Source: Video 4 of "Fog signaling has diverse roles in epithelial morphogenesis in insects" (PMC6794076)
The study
The authors use live imaging, gene expression staining and RNAi knockdown of Fog pathway components in embryos of the beetle Tribolium castaneum, with comparisons in a bug and a cricket, to test what this pathway does in early development.

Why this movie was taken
It is part of the description of normal, untreated development, giving a close-up of cells at the posterior pole of the egg in early embryogenesis. The embryo is wildtype, injected with mRNA for GAP43-YFP, which marks cell membranes (shown in green), so cell outlines are visible. It is a single panel: one confocal section through the subapical region of the cells, that is, just below their outer surface, not a projection. Ventral is to the bottom. For posterior views the eggs were propped upright with the posterior pole against the glass. The printed clock runs from 0 to 96 min; frames appear to be about 3 min apart. A scale bar is drawn, but its length is not stated.

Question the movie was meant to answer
How do the outlines, sizes and arrangement of individual cells at the posterior pole behave over time?

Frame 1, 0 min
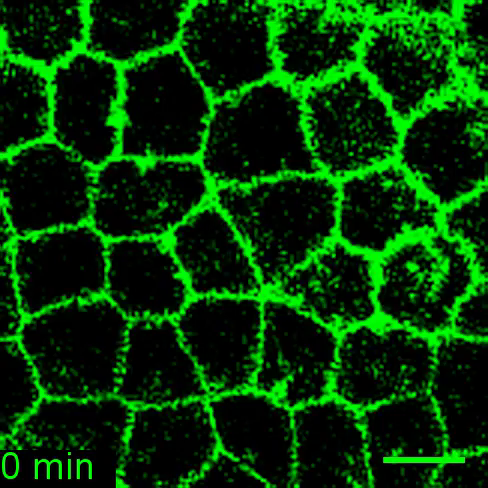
These cells form the single-layered blastoderm epithelium at the posterior pole of a Tribolium egg, an egg-surface sheet overlying the yolk. Adherens junctions couple neighbours, and actomyosin beneath the membrane sets tension along their contacts, so cells can change shape or exchange neighbours without opening the sheet. In other insects, notably Drosophila, secreted Fog activates G-protein and Rho signalling, recruiting myosin II apically so that cells constrict and the sheet bends inward. This untreated embryo provides the normal baseline: do posterior cells shrink, divide, rearrange or leave the surface plane? GAP43-YFP reports membrane, not myosin or Fog activity, so force must be inferred from shape.

At 0 min the sheet is continuous and still broadly spread. Polygonal cells of unequal area meet along mostly straight borders, with no gaps and no cluster of strongly narrowed profiles, so there is no clear sign of coordinated constriction in this subapical plane. Most corners join three cells, but several contacts are very short, including near the centre; these could be sites of neighbour exchange, which one frame cannot establish. Membrane signal is thicker, and some interiors more speckled, on the upper and right side, probably because the section there grazes sloping membrane or lies closer to the apical surface.

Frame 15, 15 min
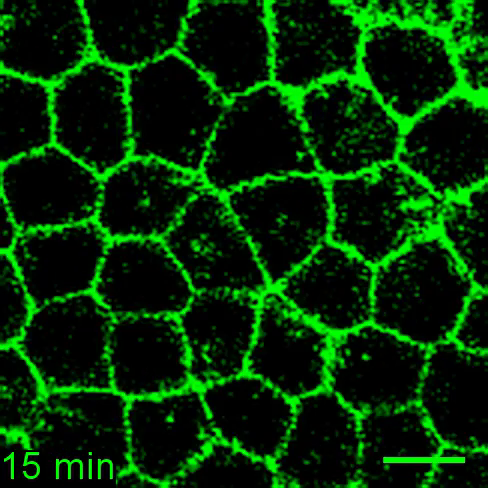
The posterior blastoderm remodels locally without closing down: cells change shape while the sheet stays continuous, and no coordinated constriction has begun. Changes in cross-section differ between neighbours. The small cell just left of centre widens, as does its left-hand neighbour, while the larger cell on its right narrows slightly. Unsynchronised actomyosin tension, with neighbours yielding, would explain this, although GAP43-YFP cannot show myosin.

One small neighbour exchange completes. At 0 minutes the upper-left and right-hand neighbours of the widening cell share a very short border that keeps it away from the cell above. That border closes into a tight point by 3-6 minutes, and from 12 minutes the widening cell instead holds a short border with the cell above. At the junction below, about five cells still converge after 15 minutes, so that tight meeting point persists unresolved. Most other neighbour relations hold, and no cell visibly divides or leaves the sheet.

Speckle clears from a right-hand cell whose outline persists, supporting the earlier idea that the section grazed its apical membrane.

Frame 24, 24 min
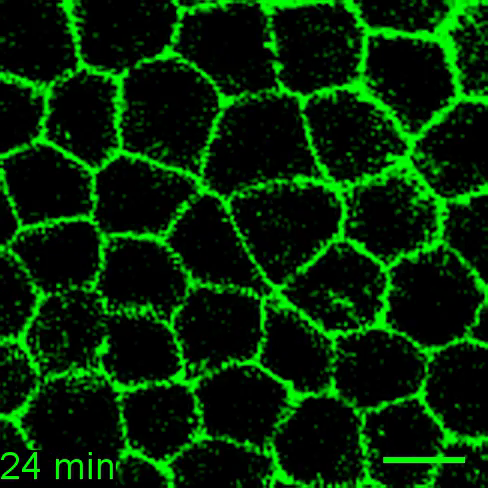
The posterior blastoderm keeps trading contacts while staying intact, with no cluster of shrinking cells. On the right, an upper cell and its right-hand neighbour lose shared border. Just below, the cell beneath them lengthens its contact with a neighbour farther right, especially from 18 to 21 minutes. It also broadens. The first border has not closed, so this is an exchange under way, not a completed one; actomyosin pulling on the short junction is a plausible cause, which GAP43-YFP cannot test.

The wedge-shaped cell left of centre keeps its newer short border with the cell above it, so that exchange has held. At the crowded junction below, the tip of the wedge now reaches the cell diagonally below and right of it along a very short border, which keeps the left-hand and right-hand cells apart.

Areas fluctuate. In the lower left, one cell narrows by 18-21 minutes and partly re-expands by 24, while its left neighbour shrinks and becomes speckled; tilting or height changes could contribute in a single section. The cell to its right widens at 18 minutes and then gives back much of the gain, so this change is largely reversible too. I see no division or cell loss.

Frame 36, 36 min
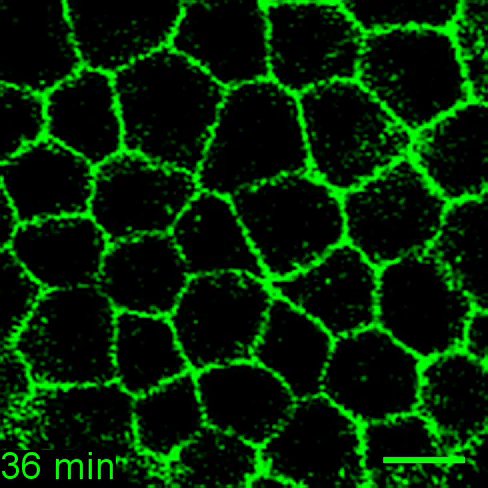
The posterior blastoderm continues to fluctuate cell by cell rather than constrict as a group. In the lower left, the cell that had shrunk and become speckled re-expands and clears, while its right-hand neighbour gradually narrows. This reversal argues against that cell having been committed to constriction or exit; pulsing actomyosin tension or a change in cell height is more likely, and a single section cannot separate them. Below and right of centre, one cell enlarges and rounds up while a cell above and to its right narrows.

Neighbour exchange is slow. The short border on the right, thought to be closing, is still present and little changed, so that exchange has stalled. The wedge-shaped cell keeps its contact with the cell above, but by 30 minutes its tip has lost the very short border with the cell below and right, leaving five cells meeting at one tight point in the central junction. Below and left of it, four cells now appear to meet at a point where two probably shared a very short border, a possible exchange intermediate. I see no division or cell loss.

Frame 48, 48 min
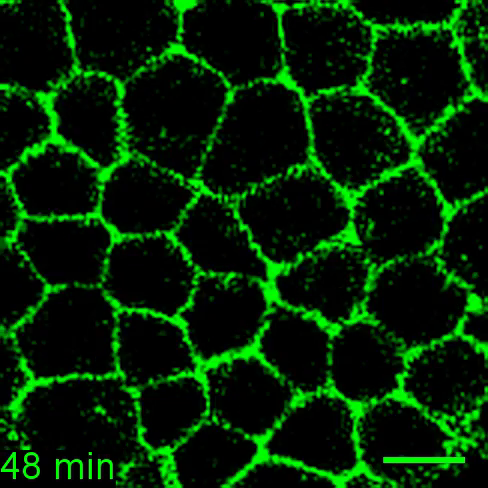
The posterior blastoderm keeps fluctuating cell by cell, with reversals rather than progressive constriction. Below and right of centre, the rounded cell stays broad until about 42 minutes, then narrows by 48, while its upper-right neighbour, narrow at 36, has widened. This opposite change suits neighbours sharing space in a coupled sheet: one cell contracts as another yields, although height changes could also alter these cross-sections. The cell left of the crowded central junction becomes smaller and stays so through 48 minutes, without disappearing.

The crowded junction itself may be starting to resolve. It is compact at 45 minutes but drawn out into a short, thick border at 48, apparently giving the cell on its right more contact with those on its left. One frame is not enough to call this a completed exchange. The short border farther right is still open, and the four-cell meeting point below and left of centre remains unresolved. The wedge-shaped cell keeps its newer upper contact, so that rearrangement looks stable. I see no division or cell loss.

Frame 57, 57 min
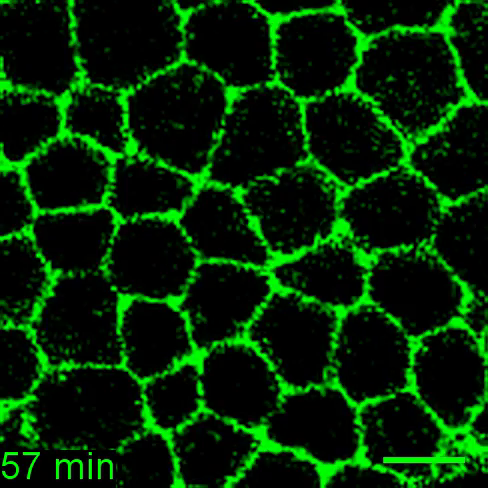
The posterior blastoderm begins to narrow as a group on its dorsal side, while single cells elsewhere still fluctuate. Six tracked cells forming a patch dorsal and left of centre lose about 18% of their combined area from 48 to 57 minutes, each of them shrinking, which exceeds their earlier swings. Over the same time the cells below and right of centre hold or gain area. Regional apical contraction with yielding neighbours would fit, as would cells growing taller and narrower; GAP43-YFP cannot tell which. The small upper-left cell shrinks most within this patch. Farther ventrally, the small lower-left cell at the four-cell meeting point also shrinks.

Fluctuation continues on top of this trend. The wedge-shaped cell left of centre and the cell below it both broaden at 51 minutes, then narrow again by 57. Such swings within minutes suit pulsatile actomyosin tension, although cell-height changes could contribute.

The crowded central junction has resolved into a short, thick border: from 48 to 57 minutes the tapering right-hand cell touches the cell to its lower left, between the wedge and the cell below right, which had met there earlier. This slow neighbour exchange is small but lasting so far. The four-cell point persists. I see no division or cell loss.

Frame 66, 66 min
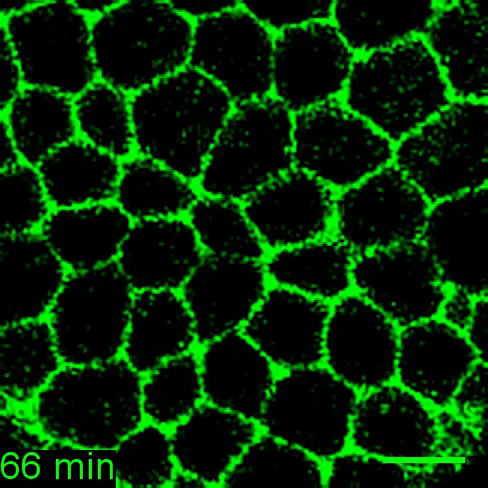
The posterior sheet now draws together across the whole field while its cells still fluctuate individually. By 66 minutes cells on the left have moved inward, bringing more cells into view at the upper left, and cells on the right have moved toward them. Tracked cells lie about 7% closer both side to side and dorsoventrally than at 57 minutes, shrinking the area they span by about 14%, with more than half of this since 63. Dorsal and ventral cells narrow by similar amounts in this interval. The patch dorsal and left of centre remains ahead, about 28% smaller than at 48 minutes, while the cells ventral of centre are near their 48-minute size. Apical contraction or cells becoming more columnar could cause this; a deeper or shallower section alone would not bring neighbours closer together.

Neighbours still trade area. Below and right of centre, one cell shortens as the cell beneath it enlarges. The small cell at the four-cell point widens by 63 minutes, then shrinks again, arguing against steady exit; the small upper-left cell stays small. The wedge above and left of the central junction narrows sharply between 60 and 63 minutes.

At that junction, the tapered cell keeps its newer border with the cell to its lower left. The right-hand short border and four-cell point persist. I see no division or cell loss.

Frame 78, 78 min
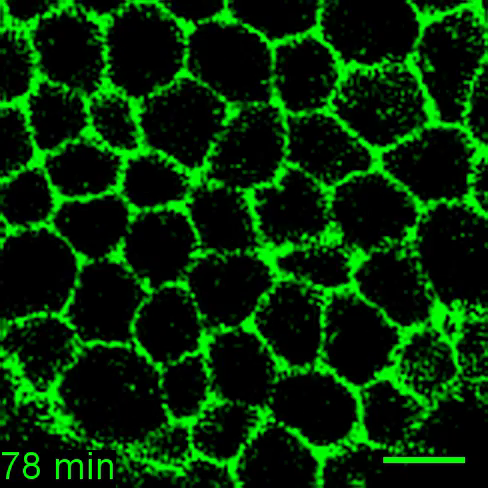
The posterior sheet continues to draw together, and the narrowing is again strongest dorsal and left of centre. Tracked cells end about 5-6% closer on both axes than at 66 minutes. The six dorsal-central cells lose nearly a fifth of their combined area, whereas cells just ventral of centre lose only a few percent, and a row farther dorsal on the left largely holds its size. Narrowing is therefore concentrated in a patch rather than scattered, as expected if these cells contract apically or grow taller before their neighbours. Membrane label cannot separate those, or show whether the cells pull or are pushed.

Single cells still differ. The small cell at the four-cell point narrows beside its enlarging left neighbour, the tapered cell flattens, and two lower-right cells get smaller. One of these fills with speckle by 78 minutes, probably as the section meets its apical membrane through tilt or a height change. The wedge above and left of the central junction re-expands by 72 minutes, then narrows again by 78, so area still pulses.

The tapered cell keeps its short, thick contact with the cell to its lower left. At the four-cell point a very short border may be forming between the upper-left and right-hand cells. The right-hand exchange still sits at a tight meeting point. I see no division or cell loss.

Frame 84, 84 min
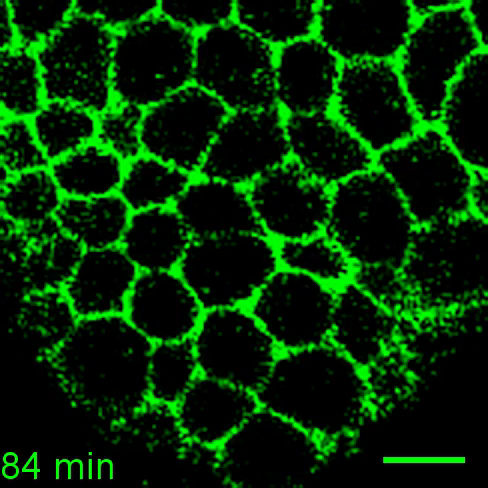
The posterior sheet changes shape as a whole: its ventral flanks drop away from the imaging plane while central cells stay in it. On the ventral right, cells dissolve into speckle from 81 minutes; on the ventral left, a large clear cell does so only by 84. Signal-free space lies beyond, as expected if the section grazes apical membrane and then leaves the embryo. The pole is probably pulling back from the eggshell; in other Tribolium embryos the blastoderm retracts from the posterior pole as a posterior plate or pit forms (PMC13569860). A wider view of what appears to be this same egg shows its eggshell fixed, so the egg itself has not tilted.

Remaining ventral cells move toward the centre: tracked cells draw about 9% closer dorsoventrally, while central cells hardly converge side to side. The dorsal-central cells narrow by a further tenth and are now about half their 48-minute area, a clear patch of small cells reaching to the left. Some of this could come from a more apical section. The tapered cell gets smaller, while a large ventral right cell widens.

The four-cell point resolves. Above the small lower-left cell, its upper-left and right-hand neighbours share a distinct border at 81-84 minutes, completing a neighbour exchange there. The right-hand meeting point stays tight. I see no division.

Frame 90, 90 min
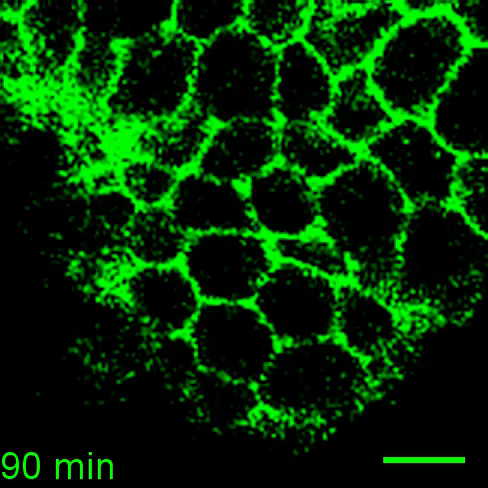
The posterior sheet now deforms fast and unevenly, its left flank sinking out of the section. From 84 to 87 minutes the small cells at centre-left compress into speckled, membrane-dense profiles. By 90 that dense patch borders a signal-free area, while larger cells dorsal to it remain outlined. Oblique apical membrane beside a gap suggests a slope or developing indentation, probably an early stage of posterior invagination.

The indentation begins at the left end of the patch whose cells had been narrowing for more than half an hour, and cells farther along that patch keep shrinking: one left of centre loses about 40% of its profile in these six minutes and one to the right about a quarter. Apical constriction here is plausible. A tilted cell cut by a flat section should look longer rather than smaller, so slope alone explains this poorly, but a section skimming domed or tapering cell tops would also give small profiles, and GAP43-YFP cannot show myosin.

Elsewhere, the tapered cell flattens to a sliver without disappearing. At upper right, a cell shrinks and turns to speckle between 87 and 90 as its dorsal-right neighbour rounds up. The small lower-left cell fades from the plane by 90, but the new border between its two neighbours is still there, so that exchange has held. I see no division.

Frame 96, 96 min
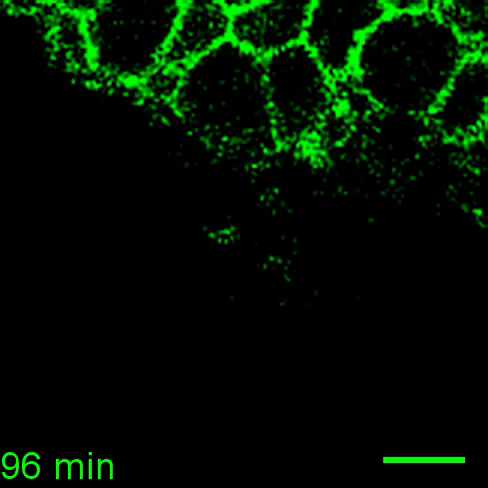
The posterior sheet drops out of the section within six minutes, the fastest and largest movement so far, so tissue-scale bending now outweighs the slow trading of area between cells. At 93 minutes a band of cells just ventral to the dorsal row turns to speckled apical membrane, while a small island of central cells beyond it stays outlined. This suggests a shallow groove with the island standing higher. The groove opens through the cells that had narrowed most, so their narrowing probably marks or helps make the fold. By 96 minutes the island too is reduced to scattered specks, while dorsal cells remain large and outlined along a speckled edge.

Cells go through outline, speckle, then absence in spatial order, which fits an intact surface sinking away better than cells dying. A wider projection of what appears to be this same egg agrees: at 96 minutes the central and ventral cells are dimmer but still outlined, and the eggshell has not shifted, so the egg did not tilt. In a cross-section of another wildtype embryo from this study, the ventral side pulls away from the eggshell as a broad plate, with a bend along its dorsal edge. Posterior invagination, with the blastoderm retracting from the pole, is therefore the likely cause, although this section cannot show how deep it goes. Contacts in the sunken cells can no longer be followed.

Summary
The posterior blastoderm is a coupled epithelium: junctions hold neighbours together, probably with actomyosin setting the tension along them, so cells can change shape while the sheet stays closed. From 0 to about 48 minutes cells widened and narrowed out of step, often reversing within minutes, with little net change. A few contacts swapped slowly: the wedge-shaped cell left of centre gained a lasting contact with the cell above it by 12-15 minutes, and the crowded central junction resolved into a short border from about 48.

From about 48 minutes a patch of cells dorsal and left of centre began to narrow together, reaching about half its area by 84, while most cells just ventral of centre changed little. The tissue drew together: between 57 and 84 minutes tracked cells came about 14% closer side to side and 19% dorsoventrally. Ventral flanks left the section by 84 minutes, the left flank by 90, and most ventral and central cells by 96, while dorsal cells stayed outlined.

This sequence suits early posterior invagination; in other Tribolium embryos the blastoderm retracts from the posterior pole to form a plate or pit (PMC13569860). A wider view of what appears to be the same egg shows no egg movement. I saw no division.

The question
Outlines, sizes and arrangement can be followed well until about 84 minutes. They first show unsynchronised, often reversible area changes, mostly stable neighbours and few exchanges (0, 36 and 48 minutes). Narrowing then becomes regional: six tracked dorsal-central cells lose 18% of their combined area by 57 minutes and 48% by 84, still at different rates from cell to cell. At 90-96 minutes the sheet sinks from the section, and a groove opens through this narrowed patch.

The outlines fit a sheet in which cells at the future fold narrow before it bends. They do not show whether apical constriction drives the bending, because a section cannot separate apical narrowing from cells becoming columnar, section depth also alters profiles, and membrane label reports neither myosin nor Fog.

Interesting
1. Narrowing is regional and foreshadows the fold. The cells that shrink most lie where the groove later appears, while cells on either side largely keep their size until the sheet sinks. Confidence is fairly high for the pattern and moderate for apical constriction as its cause, since in Tribolium condensation ventral and lateral cells also become columnar (PMC6047830). Surface-projected 3D segmentation, with a myosin reporter and Fog-pathway RNAi, would test it.

2. Neighbour exchange is rare and slow. Three small exchanges complete: above the wedge by 12-15 minutes, at the central junction between about 24 and 48, and at the lower-left four-cell point by 81-84. A fourth, on the right, shortens for over an hour without resolving. So compaction probably comes mainly from cells narrowing, not from rearrangement. Confidence is moderate, because the new borders are short. Higher-resolution E-cadherin imaging would test it.

3. By 84 minutes many cells are rounder and membrane signal thickens at their corners. Cell tops may be doming as contractility or crowding rises, leaving clefts at the corners. Confidence is low to moderate, because a more apical section would look similar. Z-stacks through the same cells, with and without Rho-kinase inhibition, would separate these.

